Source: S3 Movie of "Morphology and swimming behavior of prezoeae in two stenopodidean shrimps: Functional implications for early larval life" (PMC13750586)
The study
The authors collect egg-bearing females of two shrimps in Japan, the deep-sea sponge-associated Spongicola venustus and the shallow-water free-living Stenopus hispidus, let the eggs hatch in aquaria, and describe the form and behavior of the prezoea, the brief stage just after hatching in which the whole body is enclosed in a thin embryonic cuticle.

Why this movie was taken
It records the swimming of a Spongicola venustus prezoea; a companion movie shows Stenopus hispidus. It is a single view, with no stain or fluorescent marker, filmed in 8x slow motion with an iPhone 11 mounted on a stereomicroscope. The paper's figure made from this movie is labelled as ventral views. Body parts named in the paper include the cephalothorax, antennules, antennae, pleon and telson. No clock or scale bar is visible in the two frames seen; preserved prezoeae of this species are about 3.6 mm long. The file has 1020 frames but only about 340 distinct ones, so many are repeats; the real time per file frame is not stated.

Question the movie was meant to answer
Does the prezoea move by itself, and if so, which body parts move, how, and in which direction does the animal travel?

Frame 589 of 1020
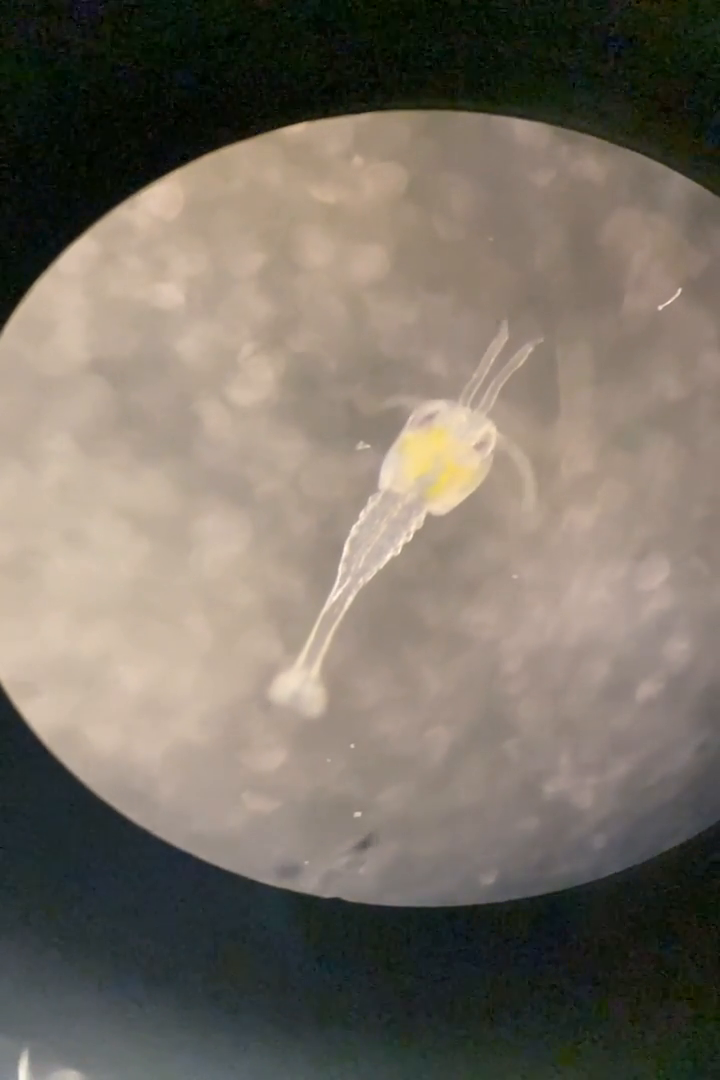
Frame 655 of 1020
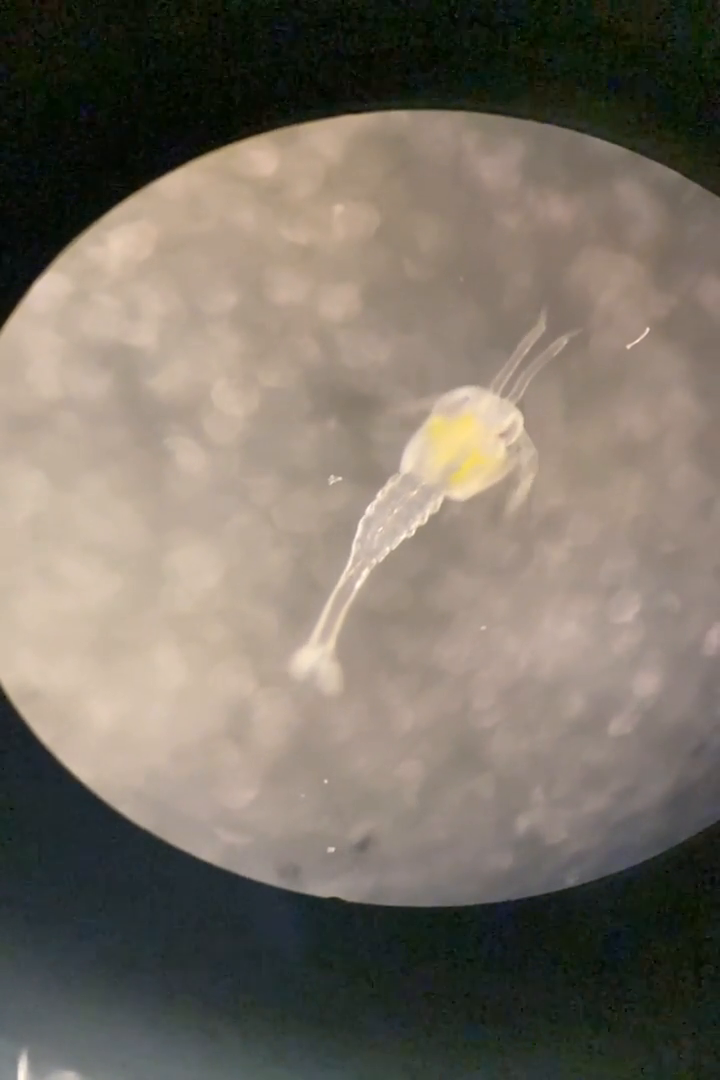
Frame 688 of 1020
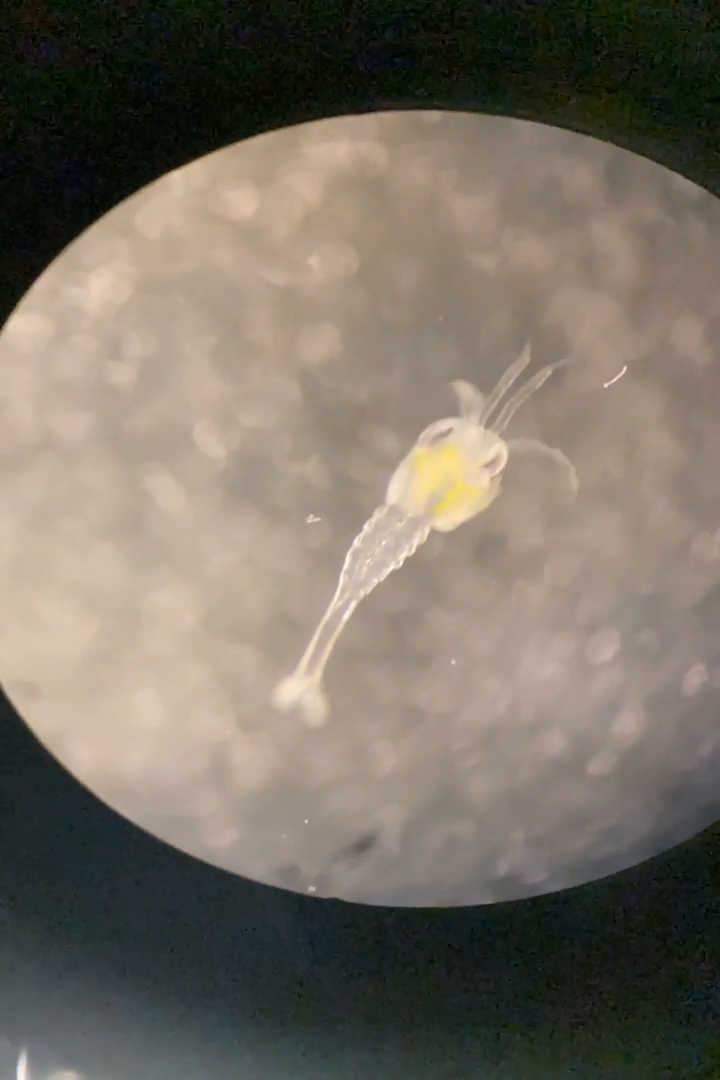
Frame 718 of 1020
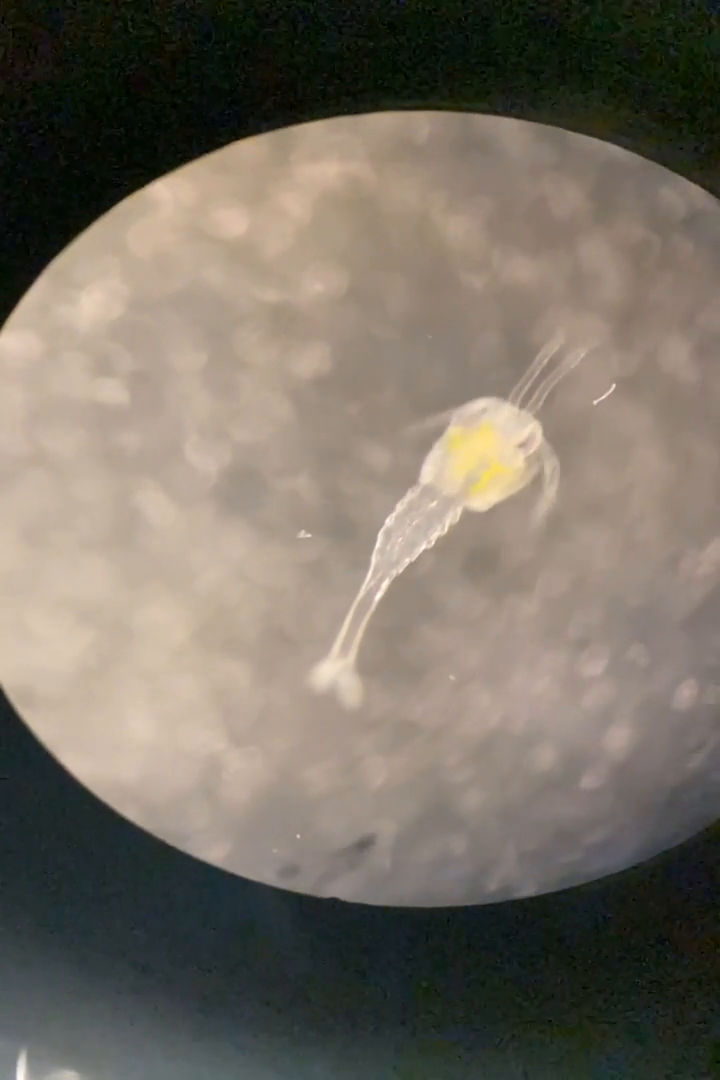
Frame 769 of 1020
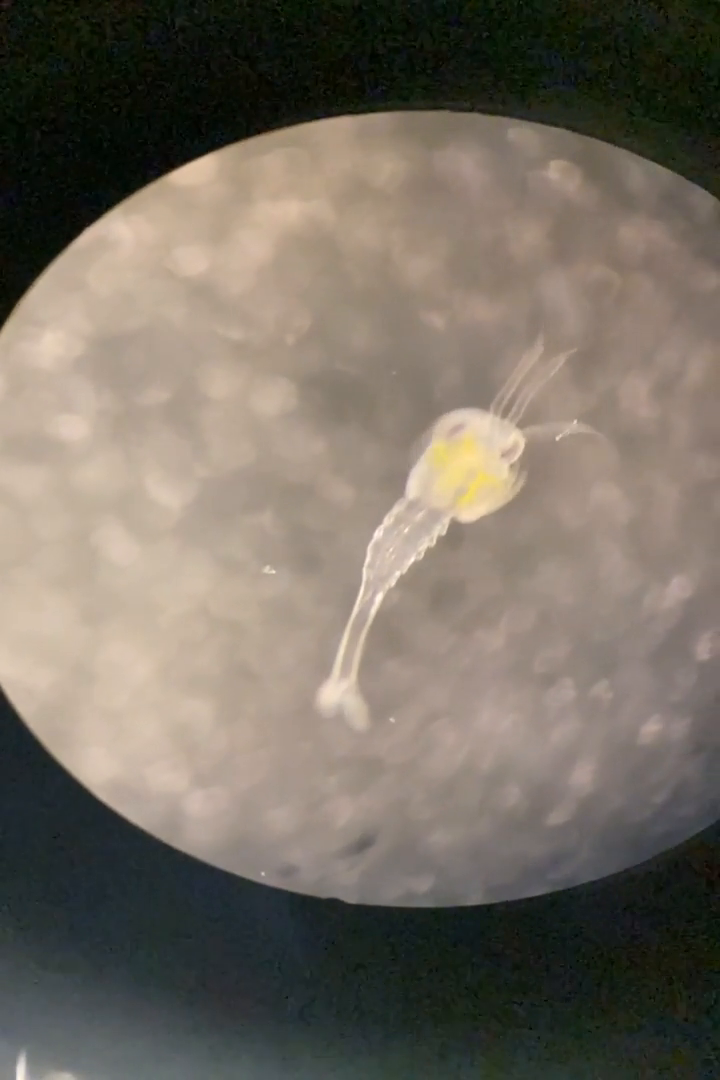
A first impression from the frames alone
Body roll probably does not just level off but passes to the opposite side after the turn reverses. During and after the first turn the eye on the inside of that turn bulges at the head margin (about 553-838). The eyes look nearly symmetrical about 901. In 959-1018 the other eye sits at the margin while the first lies well inside the outline, and the rear cephalothorax looks boxier on one side. This weakens the notes' reading that the larva simply returned to level. Yaw reverses first and roll follows, which could be banking coupled to turning, a slow rolling or helical path seen in projection, or passive response to uneven thrust. Helical swimming is known in many small planktonic larvae; here it is only a hypothesis.

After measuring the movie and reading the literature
Shrimp larva seems to tilt while turning
In one film, a newly hatched shrimp larva appears to tilt sideways during a turn, but whether it then tilts to the other side or just levels off depends on how the tilt is measured.

This concerns one turn-and-reversal in one Spongicola venustus prezoea. The test the first reader asked for came out against the sign change: the eye-to-margin difference, left minus right, is +3 px at the start, +3 at the height of the turn, +8 on the return and +2 at the end. Of four indices, two never change sign (eye margins; carapace offset along the pleon axis) and two do (eye-line skew; which eye looks larger).

What is seen: the larva, rowing with its antennae, swings its heading from about -6 to +44 degrees and back to -15, while the background rotates by less than one degree. The eye on the inside of the first turn emerges as a lobe at the head margin and the other dims. Eye-line skew against the pleon rises from -1.3 to about 16 degrees, then falls to -3.9, that is 2.6 degrees beyond its start.

What is inferred: that this is body tilt. Roll, pitch and pleon bending cannot be separated in one view. Tracking error (up to 3.5 px) is as large as the start-to-end eye-margin differences. The starting pose is already asymmetric. By eye margins and skew the last pose is nearer the first than a mirror image of the turn. Against that, eye-size ratio and carapace offset do not return to their starting values, and the half-width changes without a clear reason.

Timing is undecided. Skew is greatest just after the heading plateau, the eye-margin and pleon-axis offsets peak well into the return, and the eye-line offset correlates best slightly ahead of heading. So 'yaw first, roll later' is neither shown nor refuted. Yaw of a pitched body could give part of the pattern. Banking, uneven thrust, passive righting and helical swimming are untested; stroke asymmetry was not measured.

In the Stenopus hispidus movie, one larva appears by eye to tilt both ways. This was not measured, and supports only that such tilting can occur in another prezoea. S2 is unsuitable and S1 was not inspected.

The source text read describes strokes and changes in orientation but not roll. Fig 6 could not be viewed, and the response to reviewers returned no text, so absence from the paper rests on the text. Copepod nauplii, also rowing with head appendages, are reported to rotate about their long axis and turn by asymmetric strokes. Tilt in an antenna-driven larva is therefore an ordinary kind of behaviour, and the proposed reversal remains unresolved.

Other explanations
1. Substantial passage to the opposite roll (first reader), about 20%. For: 2 of 4 indices. Against: 2 of 4, including the proposed test; skew overshoot is only 2.6 deg.
2. Projection of yaw in a pitched body, without separate roll, about 20%. For: eye-line offset varies with heading (r = -0.88) more than with turn rate (r = -0.47) at zero lag (one excursion, axis-dependent index). Against: outward and return values differ at the same heading; in S4, by eye, both tilt signs occur while the animal points up-left.
3. Pleon/head bending, changing pitch or change of the carapace outline read as roll, about 10% as the main cause. For: half-width changes, axis dependence. Against: eye lobe and dimming of the other eye.
4. 'Yaw reverses first, roll follows': undecided. Skew peaks about 16-50 frames after the heading maximum, but heading is flat there; (a) and (b) peak later still, which favours a lag; the eye-line offset correlates best slightly ahead of heading (-60 frames), which opposes it. One event cannot fix a lag.
5. Helical swimming: untestable here, no full rotation or repeat.
6. Camera or dish rotation: excluded.

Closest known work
Nearest opened: PMC3480368 (passages on rotation and turning): copepod nauplii propelled by head appendages 'may rotate around its longitudinal axis' while jumping, and turn about the dorsoventral axis by asymmetric strokes. Same: limb-driven larval crustaceans that turn and can roll. Different: group, size, impulsive jumps. Left as new: only that an apparent tilt accompanies one turn in a stenopodidean prezoea.
PMC13750586 (opened): source; roll not described in the text read.
Not opened, search openings only: PMC7671147 (barnacle nauplius kinematics), PMC7617974 (Chlamydomonas roll and helix), PMC11673804 (ladybird banked turns). Five searches found no report on prezoea roll.

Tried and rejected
Yolk-centred eye interpolation drifted. Misread keyframes were found by forward/backward disagreement up to 70 px and corrected or dropped. The first eye-margin threshold was caught by the dark eye and antenna bases and replaced. The eye-line-based offset looked like a clean sign change, rejected as sole evidence because of axis skew. Pleon stripe not quantified; beat period estimates inconsistent, not used. Not done: tilt measurement in S4, inspection of S1, antennal stroke asymmetry.

